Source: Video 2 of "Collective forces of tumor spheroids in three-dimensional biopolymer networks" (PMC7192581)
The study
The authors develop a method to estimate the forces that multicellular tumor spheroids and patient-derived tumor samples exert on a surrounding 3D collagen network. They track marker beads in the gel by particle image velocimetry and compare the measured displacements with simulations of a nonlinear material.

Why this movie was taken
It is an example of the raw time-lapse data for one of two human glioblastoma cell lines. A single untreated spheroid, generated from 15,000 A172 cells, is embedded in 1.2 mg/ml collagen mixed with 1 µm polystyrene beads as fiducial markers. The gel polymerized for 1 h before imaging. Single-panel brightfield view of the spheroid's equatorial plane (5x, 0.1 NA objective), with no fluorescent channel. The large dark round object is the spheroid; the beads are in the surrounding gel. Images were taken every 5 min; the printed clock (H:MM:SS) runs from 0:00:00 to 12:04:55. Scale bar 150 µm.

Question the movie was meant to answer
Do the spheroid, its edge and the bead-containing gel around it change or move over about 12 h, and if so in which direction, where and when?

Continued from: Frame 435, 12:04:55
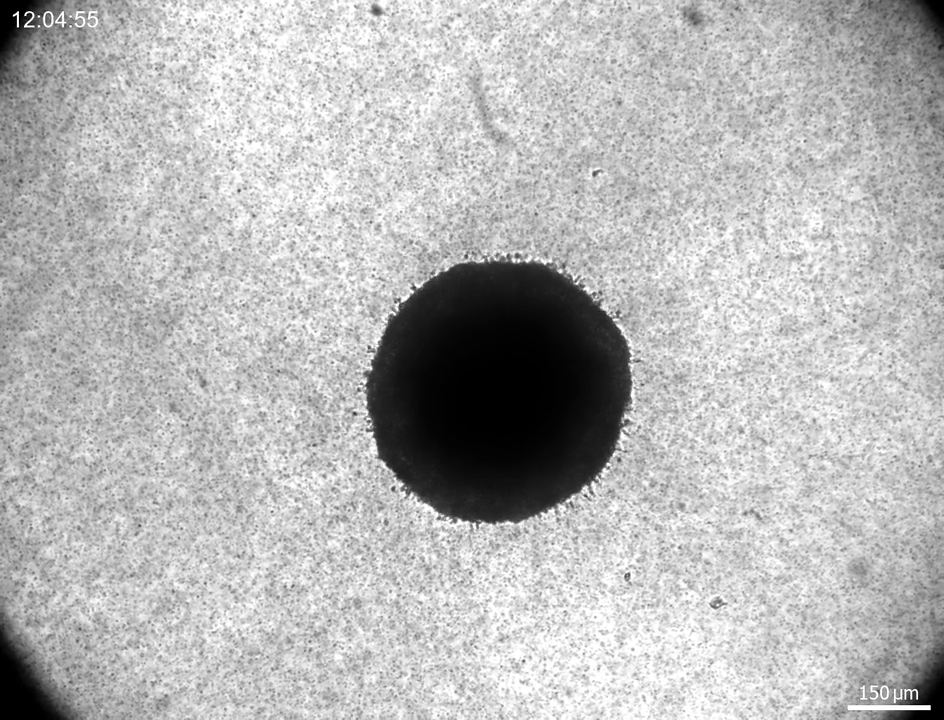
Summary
The A172 spheroid works as a collective contractile source: surface cells probably grip collagen through integrins and pull by actomyosin, and stretched fibres carry the tension far into the gel. At 0:00 the nearly smooth ball was about 470 µm across. By 1:35 it had pulled the gel inward by roughly 15–25 µm, and short radial projections had roughened its margin. The pull faded out at about 2:00; the gel then eased back outward by nearly 2 µm by about 4:00 and stayed almost still until about 4:45. Inward movement restarted from there, sped up to more than 6 µm per hour around 9:00–10:25, and eased to about 4.5 µm per hour by 12:05. The cells may have raised their pull or re-gripped fibres repeatedly, though fibre slippage could contribute. Spheroid diameter changed by only about 1–2%, so whole-ball shrinkage does not explain the gel motion. Surface structures appeared, shortened and were replaced. Some were probably protrusions, others gathered beads. One small body lost its visible link to the edge at about 10:10, but no cell migrated away.

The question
The movie answers this clearly for the gel and partly for the edge. Collagen moved toward the spheroid almost equally from every side, and out to the edge of the field: between 0:00 and 12:05, landmarks above and to the lower right travelled about 50–55 µm, and one beside the right flank was drawn almost onto the margin. Motion was fastest in the first hour, absent or slightly outward from about 2:00 to 4:30, and then renewed to the end; the frames at 0:00, 1:35, 4:45, 7:20, 9:40 and 12:05 show this. The spheroid's centre shifted about 12 µm, mostly in the first hour and together with the gel, so stage drift is the likely cause. Its edge roughened without sustained invasion. Displacement alone does not give force, and only one untreated spheroid is shown.

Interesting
1. The pull paused, then resumed. The gel moved inward about 20 µm by 1:35, had no net inward motion from then until 4:45, and gained about 8 µm by 7:20, 13 µm by 9:40 and 12–13 µm by 12:05. I am sure of the timing, not the cause. A U87 spheroid filmed the same way slowed steadily without stopping, so the pause is not a general feature of this assay. Two processes may overlap: early contraction of collagen by glioblastoma spheroids can come from spheroid surface tension and fluid flow in the gel (PMC11069407), whereas in fibrosarcoma spheroids myosin or ROCK inhibition greatly reduces bead movement (PMC4791242). Myosin inhibition at 1, 4 and 10 h, followed by measuring recoil, would help separate active tension, surface tension and lasting remodelling.

2. Some projections ran outward, then left a body behind. At the lower left (about 6:40–7:35) and the top (9:35–10:10), a spike reached 20–30 µm, its dark material gathered at the tip, and the body was then carried back with the gel. These may be protrusions or cells that advanced but were hauled back by the collective pull. I am fairly sure of the sequence, not of the identity. Membrane- and nucleus-labelled imaging would show whether a whole cell or a fragment moves out.

3. The granular rim became darker and smoother, although the surrounding gel became brighter. Surface cells may have flattened or packed more tightly, but a changed optical plane could look similar, so my confidence is low. Labelled light-sheet imaging could measure cell shape and packing.

